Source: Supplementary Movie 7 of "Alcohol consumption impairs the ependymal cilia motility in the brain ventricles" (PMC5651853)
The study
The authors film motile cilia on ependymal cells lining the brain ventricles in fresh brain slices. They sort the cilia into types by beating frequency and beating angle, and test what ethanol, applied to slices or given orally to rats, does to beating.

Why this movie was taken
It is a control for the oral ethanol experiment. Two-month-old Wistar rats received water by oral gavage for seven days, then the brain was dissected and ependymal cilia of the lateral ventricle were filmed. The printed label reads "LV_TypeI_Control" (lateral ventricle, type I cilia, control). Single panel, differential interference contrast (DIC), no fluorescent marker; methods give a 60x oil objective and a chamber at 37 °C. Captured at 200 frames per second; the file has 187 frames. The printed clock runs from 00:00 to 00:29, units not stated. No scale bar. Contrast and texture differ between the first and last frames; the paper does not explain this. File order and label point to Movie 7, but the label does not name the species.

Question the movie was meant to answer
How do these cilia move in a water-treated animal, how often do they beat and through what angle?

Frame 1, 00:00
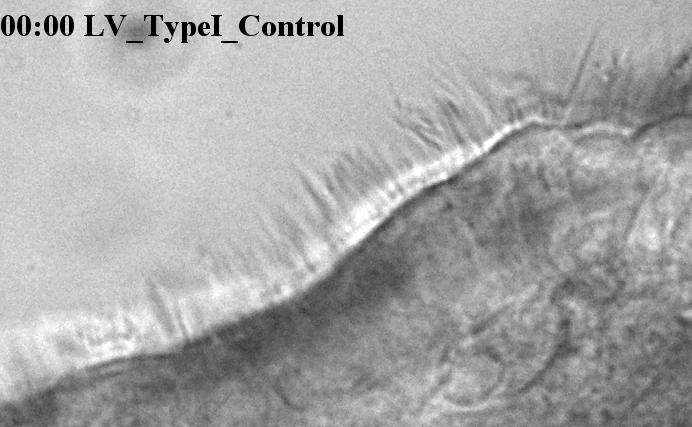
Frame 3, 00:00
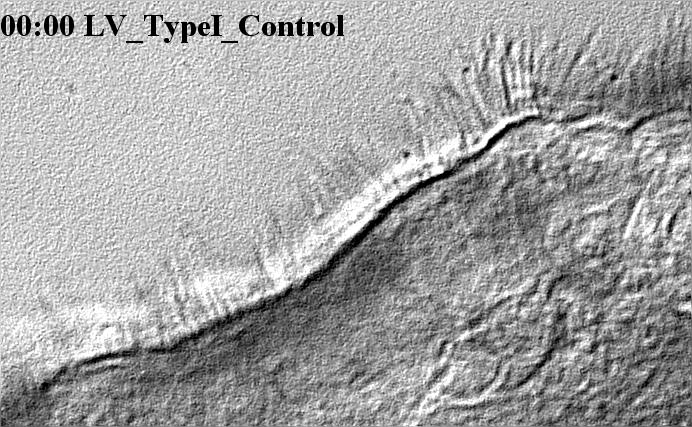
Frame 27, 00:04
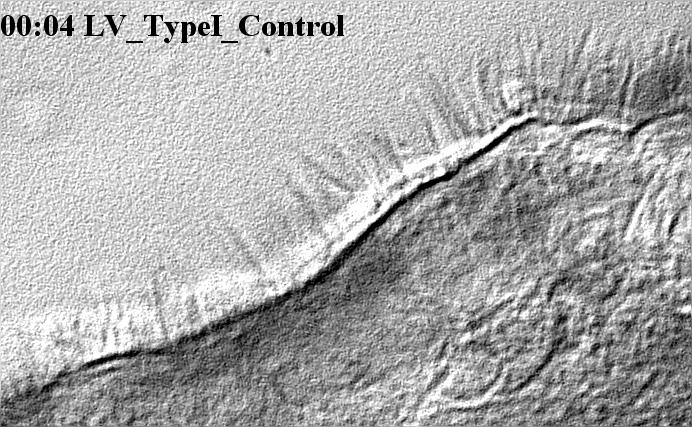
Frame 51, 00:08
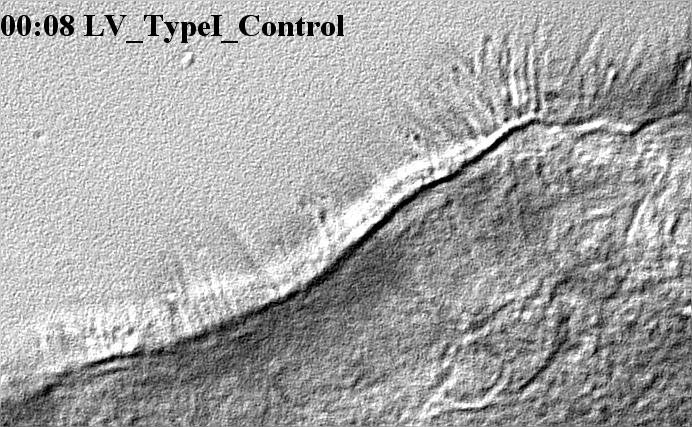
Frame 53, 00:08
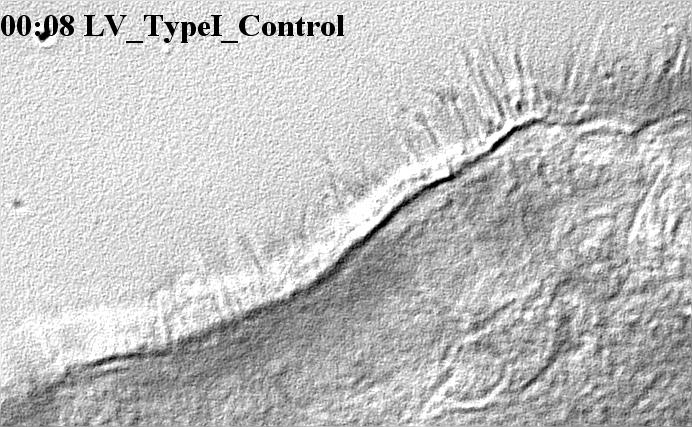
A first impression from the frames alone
The clock advances 0.160 units per frame, exactly 32 times 5 ms: the movie may be a 30 s recording thinned 32-fold, which would make the 75 Hz reading an alias. Seen: taking frame 1 as zero and a truncated clock, frames 51, 101 and 176 already read 8, 16 and 28, so the step is at least 0.1600. Frame 182 still reads 28, so the step is below 0.1603. Every labelled frame fits 0.160. Frame 63 reads 9 where 9.92 is expected, which shows truncation. Inference: 0.160 is 32 x 5 ms. A 30 s recording at 200 frames per second has 6000 frames, and 6000/32 = 187.5, close to the 187 in the file. If the clock is in seconds, frames are 160 ms apart, and the crest's 3/8 cycle per frame gives only a set of candidates, 6.25 x (n plus or minus 3/8) Hz, for example about 35.2, 60.2, 64.8 or 75 Hz. This would ease the puzzle of bodies lasting one frame. The alternative is a clock showing 32-fold slowed playback, with 75 Hz then standing if no frame was dropped. The notes doubted the 5 ms spacing but did not use the clock arithmetic.

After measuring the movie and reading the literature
Rat cilia movies may be sampled too slowly
The clock printed on four of four rat movies opened advances 0.16 units per frame, and in the main movie drifting bodies stay sharp yet cannot be followed to the next frame, so frames may be much further apart than the 5 ms used to calculate beat frequency, but no time stamp was available to test this and one rhythm argues against it.

Ependymal cilia can be timed only if the camera returns at least twice per beat. The paper plots about 67 Hz for this rat control (Figure 4) and states 200 frames per second. The decisive test, camera time stamps, could not be run, and one measurement goes against the slow-sampling reading, so what follows is a doubt and not a correction.

The clock reading itself is right. All 29 digit changes in Movie 7 fit 0.160 per frame, bounded between 0.1600 and 0.1602. The step recurs in 3 of 3 other rat movies opened (8, 9, 11), while Movies 1 and 3 carry a counter advancing one per frame. The sister rat movies have 200 frames, so matching 187 to a 30 s recording divided by 32 is a coincidence. The listed 75 Hz is not an alias: at 160 ms it makes exactly 12 cycles and would look still.

A printed clock may show playback time, so I looked for physical evidence. In Movie 7, 471 drifting bodies were matched in the next frame no better than chance; in Movies 8 and 9 the match was near chance but not cleanly so; in Movies 1 and 3 bodies were readily followed. Movie 11 was not put through that test and its lumen shows weak continuity. Four large Movie 7 bodies have edges only 2 to 4 pixels wide. If exposure filled the interval, as the authors' rule of exposure times frame number implies, bodies moving that far would smear. In Movie 9 alone, tissue rings by tens of pixels, with 0 to 4 pixels of blur in most early frames but 4 to 12 in frames 1, 4 and 7. By inference the exposure fills a small part of the interval: either the interval exceeds 5 ms, or the shutter was much shorter than stated.

Against a long interval: most of Movie 7's rhythm is rigid shaking, but the crest keeps a line at 0.376 cycle per frame, steady in each third. At 160 ms that is too steady for cilia unless it is residual shake, and the test for that failed. The ringing decay also suits 5 ms, and a weak jitter line is shared with Movie 1. Short-shutter 5 ms sampling would however require flow near 1 mm/s, against 15 to 22 um/s in rat explants (scale inferred).

I put an interval of at least 20 ms in Movie 7 at 0.55, exactly 160 ms at 0.40 and thinning at 0.07. Undersampling as a source of wrong ependymal frequencies is known; only the caution about these files is new.

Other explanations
1. 5 ms interval, clock showing slowed playback (6.25 frames/s). FOR: legends and Methods say 200 frames/s; crest line stability; ringing time scale; 0.342 line shared with Movie 1; Movies 1 and 3 clocks are not real time either. AGAINST: needs a shutter far shorter than the stated 5-10 ms and flow above about 1 mm/s. About 0.40.
2. 30 s recording of 6000 frames thinned 32-fold (first reader). FOR: 6000/32 = 187.5. AGAINST: 3 of 3 sister movies with the same step have 200 frames (32 s); nothing shows discarded frames. About 0.07 (inside the 0.55).
3. Intermediate interval (20-150 ms), arbitrary clock step. FOR: meets the blur and body tests, eases the crest problem. AGAINST: no direct evidence. About 0.15 (inside the 0.55).
4. Bodies lost only through fast flow or leaving focus. Explains some losses, but a sharp body in a gapless 5 ms exposure cannot travel over 50 px per frame unsmeared. Low alone; with a short shutter it becomes rival 1.
5. The crest rhythm is stage or tissue shake. True for 0.339 and for mid and left cilia; for the crest 0.376 survives alignment, but the shake line at 0.371 is one bin away, so leakage is not excluded.

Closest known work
Nearest: PMC3555703 (opened): rat ependymal cilia at 400 frames/s, 1/2000 s shutter, 36.4 Hz at 37 C; attributes the photodiode's underestimate to 25/s video missing cycles. Same principle, undersampling misreads ependymal frequency. What is left as new is only the timing doubt about these particular files.
PMC5651853 (source; opened): gives the exposure x frames rule, not the clock mismatch.
PMC3607980 (opened): ciliaFA, 250-500 frames/s, ependymal 34-52 Hz, at least 120 frames/s advised.
PMC3626944 (opened): rat ependyma with ethanol at 400 frames/s; only the passages on frame rate and Hz were read.
PMC10442439 (opened): rat ependymal explants 36-48 Hz, flow 15-22 um/s.
Three searches gave no paper whose title or opening comments on the timing of these movies.

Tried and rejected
- 187 frames = 30 s x 200/32: rejected; sister movies with the same step have 200 frames.
- 75 Hz as an alias candidate: rejected by arithmetic; 75 x 0.16 = 12.0 cycles, which would look stationary.
- Per-site narrow-band threshold: NaN under the printed text in Movies 7 and 9; replaced by a check.
- First registration: software error; replaced by a check.
- Texture-gradient blur test: no blur seen, but pixel grain may dominate; replaced by reference matching with a positive control.
- Phase-folding the crest: failed (NaN, empty bins); no evidence either way, and no calls remained to repeat it.
- Brightness for timing: frame 1 of Movies 7 and 11 and frame 9 of Movie 8 lack the embossed look, and contrast drops when a large body is present, so frames look individually processed.
- AVI header frame rate: not available in the decoded data.

